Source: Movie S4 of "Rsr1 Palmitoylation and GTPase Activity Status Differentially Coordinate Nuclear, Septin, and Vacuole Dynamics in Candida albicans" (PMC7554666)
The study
The authors delete or mutate Rsr1, a Ras-like GTPase that guides directional growth, in the fungal pathogen C. albicans, and examine how yeast cells and hyphae are organised inside.

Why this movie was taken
It is one of several time-lapses following nuclei and septins in living hyphae of the rsr1Δ mutant (RSR1 disrupted by CRISPR-Cas9). The strain carries Nop1-YFP, a nucleolar protein used to follow nuclei, and Cdc3-GFP, a septin that marks septin rings; both appear green here, so they are told apart by shape and position. Cyan is calcofluor white (2 µg/ml), which stains cell walls and the chitin of primary septa; zones of new growth do not bind it. Single panel, spinning disk confocal; each frame is a maximum projection of a z-stack. Frames are 3 min apart, played at 3 frames per second. No clock or scale bar is visible in the frames supplied.

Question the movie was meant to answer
In a hypha lacking Rsr1, when and where do nuclei divide and move, relative to the septin rings and septa?

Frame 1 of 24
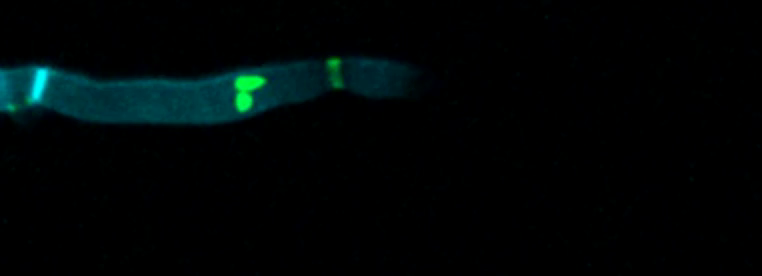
The system is the apical compartment of a *C. albicans* hypha, a tube that extends by adding wall at its tip. In wild-type hyphae the tip leaves behind a septin ring marking the future septum. The nucleus divides after the ring forms. It was long described as dividing across the ring, but imaging every minute with these same markers found none of 42 divisions across the septal plane: they occurred behind it, and one sister then crossed into the daughter compartment before chitin closed the septum [PMC4767323]. Rsr1 is a Ras-like GTPase that helps position polarity proteins such as Cdc42. The movie asks where nuclei divide and move without it.

Here the hypha has committed to a septation site but has not built the septum: a Cdc3 ring spans the tube near the visible front, with no bright chitin band. An older, finished septum, strongly stained by calcofluor, closes the compartment at the rear, with a little Cdc3 on the tube wall just behind it. The nucleolar Nop1 signal lies between ring and septum, nearer the ring, as two touching lobes side by side across the tube. They could be one nucleus with a lobed nucleolus, a nucleus starting to divide, or two close nuclei; later separation should help decide. The wall stain fades just beyond the ring, so the growing tip probably extends further, unseen.

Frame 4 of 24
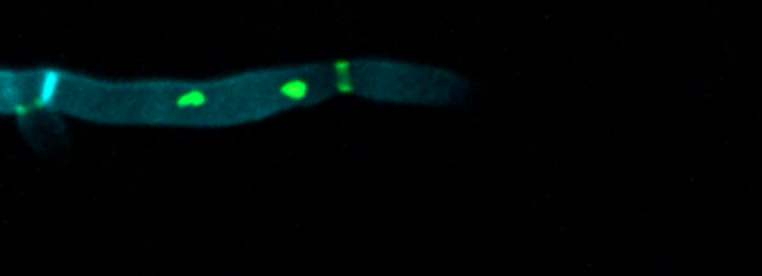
The two Nop1 bodies are most likely two nuclei pulled apart within one compartment, entirely behind the septin ring. The lobes realign along the hypha, still touching, then part abruptly within one 3-min step and continue apart more slowly, one toward the ring and the other rearward. No strand or bridge joins them in any frame, and the rear body is the smaller by about a quarter once apart, which favours two existing nuclei over fresh sisters and argues against a single lobed nucleolus. An anaphase falling between frames remains possible, since the spindle is unlabelled and the parting is fast. Microtubule-based pulling would fit the movement, but nothing here reports it.

Lying behind the ring is not itself abnormal, because in wild-type hyphae nuclei divide within this compartment and one sister then crosses [PMC4767323]. Two nuclei here before division would be the departure. The Cdc3 ring holds its place relative to the old septum and shows no chitin band, leaving a route apparently open.

Growth continues meanwhile: the tip extends, and a weakly stained bulge enlarges beside the old septum, with Cdc3 at its base, probably an emerging branch.

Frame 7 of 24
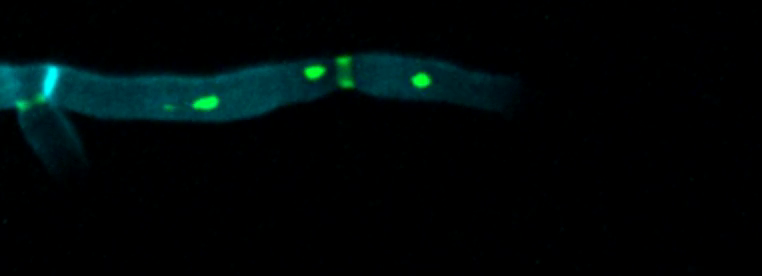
The compartment probably began with two nuclei, and one of them has now moved through the septin ring and divided at or just beyond it. The two Nop1 bodies first come back together mid-compartment and touch, one drawn into a strand. Three minutes later one has travelled more than two tube widths and lies stretched beyond the ring, its rear end at the Cdc3 and a small fragment leading tipward. Three minutes after that there are three bodies: one well into the apical compartment, one just behind the ring and one further back. The front pair are compact, similar in size and together about equal to the stretched body, while the rear body changes little, as expected if the stretched nucleus split and one daughter returned through the ring. Because Nop1 marks only the nucleolus, the rest of that nucleus could still have spanned the ring. This differs from wild-type hyphae, where divisions were seen behind the ring [PMC4767323].

Daughters of an anaphase would not normally rejoin and divide again within about 9 min, so the earlier parting was probably movement of two existing nuclei.

The rear body now trails a thin rearward thread, perhaps its own mitosis starting. The ring shows no chitin band and evidently lets nuclei pass both ways, while tip and branch keep extending.

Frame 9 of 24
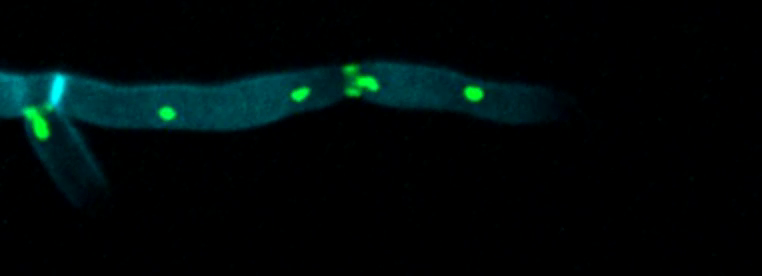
The second nucleus has now divided too, entirely behind the septin ring, so two nuclei sharing one cytoplasm have become four. Within one 3-min step, the rear Nop1 body and its trailing thread are replaced by two smaller, compact bodies about equally far to either side of its old position. This confirms the suspected mitosis and supports a binucleate start.

The ring does not keep the resulting nuclei apart. The nucleus just behind it presses against it, then appears on its tipward side, still elongated, probably pulled through by cytoplasmic microtubules. That leaves two nuclei ahead of the ring and two behind; the more forward of the rear pair also advances, while its sister barely moves. Cdc3 still spans the tube without evident narrowing or a chitin band, so septation lags behind both divisions.

Meanwhile, a nucleus from the compartment behind the old septum enters the growing branch. Its Nop1 signal stretches past the Cdc3 at the branch base, fitting migration through the neck; division there remains possible.

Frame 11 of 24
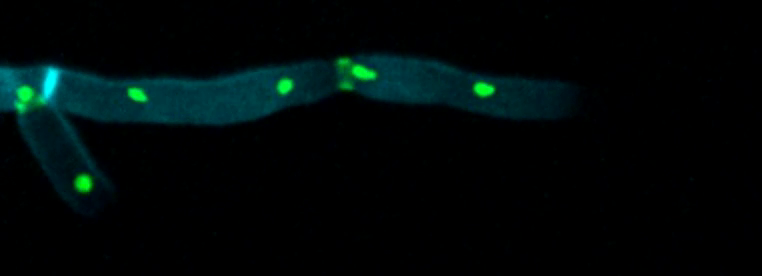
The subapical compartment has divided a nucleus at the branch neck, supplying the new branch with a nucleus and keeping one behind. The Nop1 signal, which was straddling the neck, first draws out into two lobes joined by a thin bridge, lying almost wholly on the branch side with its rear end at the Cdc3. Within the next 3 min it resolves into two compact, round bodies, one near the branch tip and one back in the parent tube beside the old septum. That settles the earlier uncertainty in favour of mitosis after the nucleolus had entered the branch, with one daughter returning through the neck, much as one daughter returned through the ring in the main hypha. Chromatin is unlabelled, so it may still have spanned the neck. The speed fits spindle elongation plus cytoplasmic microtubule pulling, though neither is labelled.

In the main hypha, four nuclei remain, two on each side of the ring. They first spread away from it, then the pair flanking it drifts partly back, suggesting their positions are not yet fixed. The Cdc3 ring persists without a chitin band, so this cytoplasm probably remains continuous.

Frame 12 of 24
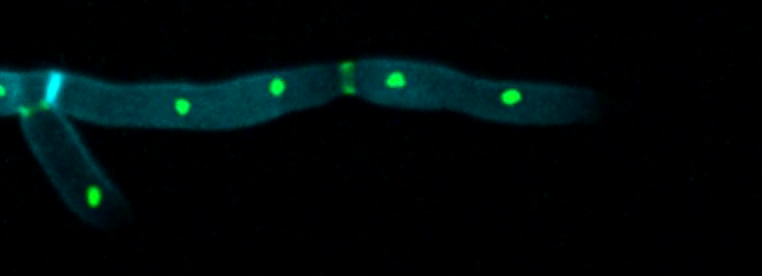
The nuclei are now being repositioned rather than divided. The count holds at four in the main hypha, and the compact Nop1 bodies have moved independently. The rearmost nucleus travels roughly a tube width tipward while the one just behind the ring slips slightly back, narrowing the gap between them. Ahead of the ring, both nuclei move forward, the leader roughly keeping pace with the growing tip. Uneven, two-way movement fits cytoplasmic microtubules and motors pulling on each nucleus, rather than bulk flow carrying all of them together, though neither is labelled.

The earlier drift back toward the ring was therefore temporary, and both flanking nuclei now stand clear of it. Cdc3 shows as an uncrowded band across the tube, with no chitin.

In the parent compartment, the daughter left by the branch division retreats rearward from the neck, while its sister stays near the extending branch tip. Cdc3 persists at the branch base without a chitin band, so nuclear partitioning is ahead of septation here too.

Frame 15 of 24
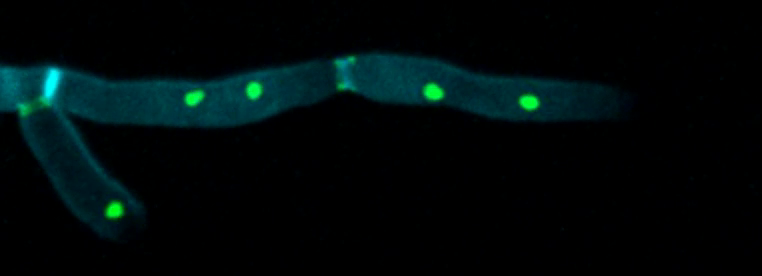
The main hypha has started cytokinesis, sealing two nuclei into each future compartment. The single Cdc3 band splits into two parallel rings, and within the next 3 min calcofluor signal becomes clear between them: the first chitin of a primary septum. In budding yeasts, septin splitting accompanies actomyosin ring constriction and chitin synthesis in the gap; probably the same is happening here, though neither machinery is labelled. The septum is still much fainter than the old one, so whether it has closed is unclear.

Both nuclei flanking the site have moved away from it, and none crosses it. The Nop1 bodies stretch and change spacing, but the count stays at four, so this looks like cytoskeletal pulling rather than new mitoses.

At the branch, the parent-side nucleus swings back to press into the septin-marked neck, then withdraws rearward within 3 min. That neck was evidently still a possible route, and its Cdc3 shows no clear split or chitin band, so septation there lags.

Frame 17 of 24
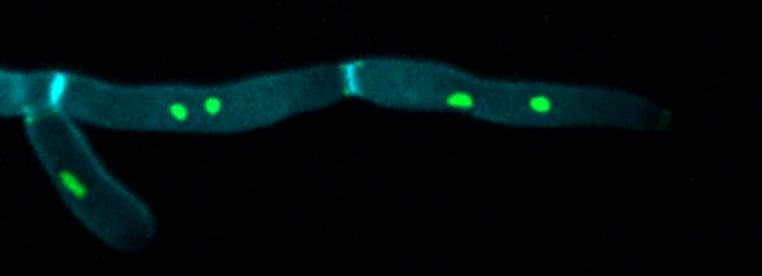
The septum in the main hypha is being built up, now with two nuclei committed to each side. Calcofluor signal between the split Cdc3 rings sharpens and brightens at each step into a continuous chitin plate, while the flanking Cdc3 weakens, as expected if septins disperse once their scaffolding role is ending. The plate probably is closed or nearly so, though a small pore could not be seen.

Nuclei keep moving within their compartments without dividing. The rear pair comes side by side across the tube, then parts again and lies further back, so which is which is no longer certain. Both apical nuclei end further tipward, the leader after a brief retreat, but the tip outruns it. Faint Cdc3 newly appears across the tube at the visible front, where wall stain fades. It is probably a nascent septin ring with unstained new wall beyond it, although the faint septin cap known at growing hyphal tips [PMC4398349] cannot be excluded from one weak frame.

In the branch, the nucleus leaves the tip region and retreats toward the neck, slowly and then faster, elongating along its path. This opposes tip growth, so it is probably pulled by microtubules; early mitosis is less likely. Cdc3 at the neck fades to less than half its earlier level, but no clear chitin band shows there yet.

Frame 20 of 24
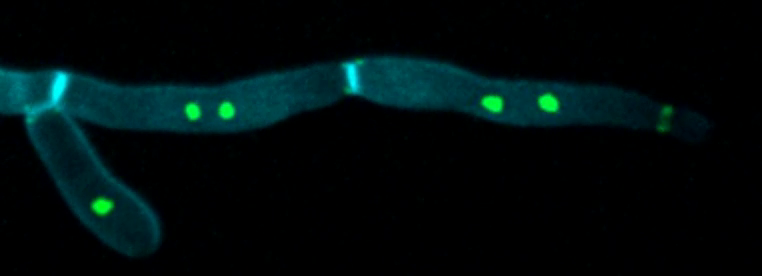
The apical compartment has started another cycle, assembling a new septin ring while it still carries two nuclei. Cdc3 strengthens into a band across the tube and stays at a fixed distance from the new septum, while weakly stained tip wall appears beyond it; a cap would have advanced with the tip. Both Nop1 bodies lie well behind the ring, much like the movie's binucleate start, so the extra nucleus has been passed on. The rear one advances; the leader stretches forward, then rounds up and slips slightly back. Neither divides.

In the branch, the elongated nucleus becomes one compact body within 3 min and moves back tipward, favouring transient pulling over mitosis. A thin calcofluor line now spans the neck and brightens as Cdc3 there almost disappears, so that septum is forming, beginning about 20 min after the branch's nuclear division. Branch extension has become slow.

The main septum stays intact with two nuclei behind it, and Cdc3 remains only at its edges.

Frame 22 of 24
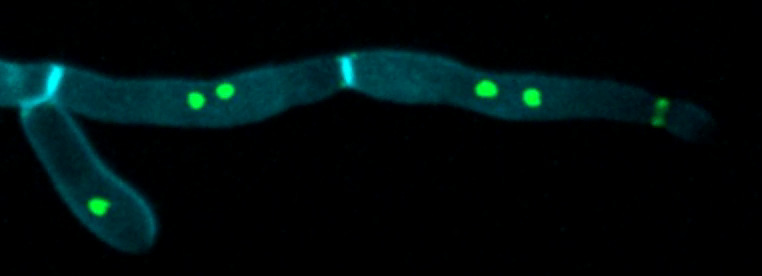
The apical compartment remains between mitoses, with its new division site marked but neither nucleus approaching it. The Cdc3 ring keeps a constant distance from the main septum, while the weakly stained tip lengthens slowly beyond it. Meanwhile both Nop1 bodies slip rearward, the leader by about a third of a tube width within 3 min. The leader then holds while the rear one recovers, so the pair ends closer together and the leader farther from the ring. They stay compact, with no thread or split. This uneven movement fits unlabelled microtubules and motors pulling in both directions. In wild-type hyphae the ring also appears before mitosis and the nucleus is very mobile without needing to reach the ring to divide [PMC4767323], so neither the lag nor the distance is a defect. What stands out is two nuclei sharing one site, although some wild-type compartments also carried several Nop1 spots.

Behind the main septum, the pair creeps slightly tipward without dividing. In the branch, the nucleus only jitters, while calcofluor signal at the neck sharpens into a continuous line, strengthening the case that this septum is forming.

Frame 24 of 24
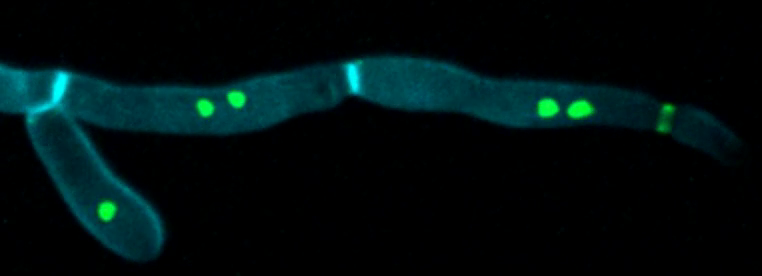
Both nuclei of the apical compartment have moved toward the new septin ring. Their Nop1 bodies advance tipward in both 3-min steps, the leader by nearly a tube width in all and the rear one by more, so the pair closes up. The leader first draws out a point toward the ring, then becomes a smooth oval, as expected if microtubules and motors pull its front edge, though neither is labelled. Because both outpace the tip while the Cdc3 ring holds its distance from the main septum, active transport fits better than being carried along by growth.

Neither nucleus divides or reaches the ring before the movie ends: the leader is still about two tube widths short, and no chitin band forms there. These nuclei have moved forward and slipped back before, so this may be migration toward the division site or another excursion. In wild-type hyphae mitosis happens behind the ring after roaming of this kind [PMC4767323], so the approach neither shows nor excludes a fault in navigation without Rsr1. What is established is that two nuclei again share one site, which could give another doubled or unequal partition.

The pair behind the main septum and the branch nucleus barely move, each confined behind its chitin-lined boundary.

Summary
The hypha extends at its tip. Cdc3 rings mark septum sites, nuclei divide, and chitin then seals the compartments. Here the apical compartment probably began with two nuclei, both behind the septin ring (0 min). One moved through the ring, appeared stretched just beyond it at 15 min and had divided by 18 min, one daughter returning through the ring. The other divided entirely behind the ring by 21 min, and one nucleus from the rear side passed through the ring by 24 min. That left two nuclei on each side, and they drifted both ways without dividing again. Cdc3 split at 39 min and chitin appeared between the rings by 42 min, maturing into a septum that sealed in two nuclei per compartment. Meanwhile, a nucleus from the next compartment entered a new branch and divided at its septin-marked neck by 30 min, one daughter returning to the parent tube; chitin lined the neck from about 51 min. The apical compartment began a new ring at about 48–51 min, and both its nuclei moved toward that ring by 69 min without dividing.

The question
The movie answers this partly. Division has no fixed place relative to septin: one mitotic figure lies at or just beyond the ring (frames 6–7), another wholly behind it (frames 7–8), and the branch nucleus divides on the branch side of its neck (frames 10–11). In wild-type hyphae imaged every minute with these markers, none of 42 divisions crossed the septal plane; they occurred behind it and one sister then crossed [PMC4767323]. So the division behind the ring is ordinary, and the departures are the two starting nuclei and the division beyond the ring with a daughter coming back. Nuclei move both ways before septation, and one crosses the ring after the mitoses. Chitin follows about 21 min after the second division (frames 8–15), giving two nuclei per compartment. Some limits remain. The origin of the extra nucleus precedes the movie, spindles and chromatin are unlabelled, and Nop1 shows only the nucleolus. Some wild-type cells also carry several Nop1 spots [PMC4767323], and one hypha without a matched control cannot show that losing Rsr1 is the cause.

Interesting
1. The two nuclei divide about 3 min apart, one frame, in shared cytoplasm. Diffusible cell-cycle signals may nearly synchronise them. Synchrony is not obligatory: in another hypha of this mutant (Movie S2), two of three nuclei divided together and the third about 45 min later. Confidence is moderate for the timing and low for the cause. Labelled tubulin and a mitotic cyclin, followed in many multinucleate compartments, would test it.

2. The new ring forms about as far from the main septum as that septum lies from the older one (about 7% farther), although the compartment carries two nuclei. Septum spacing may follow hyphal length or time more than nuclear number. Confidence is low, from one interval. Spacing could be compared between compartments with one, two or more nuclei, and after a nocodazole block.

3. The branch slows from about 40 min (frame 14), before chitin lines its neck, to roughly a third of its earlier rate or less, and its rounded tip becomes clearly outlined by calcofluor (frames 20–24), while the main tip keeps extending and stays weakly stained. Its polarised growth may have stalled or become yeast-like. Confidence is high for slowing and low for identity; calcofluor or light stress is possible. Spitzenkörper (Mlc1) and active Cdc42 reporters, longer imaging and dye-free controls would help.

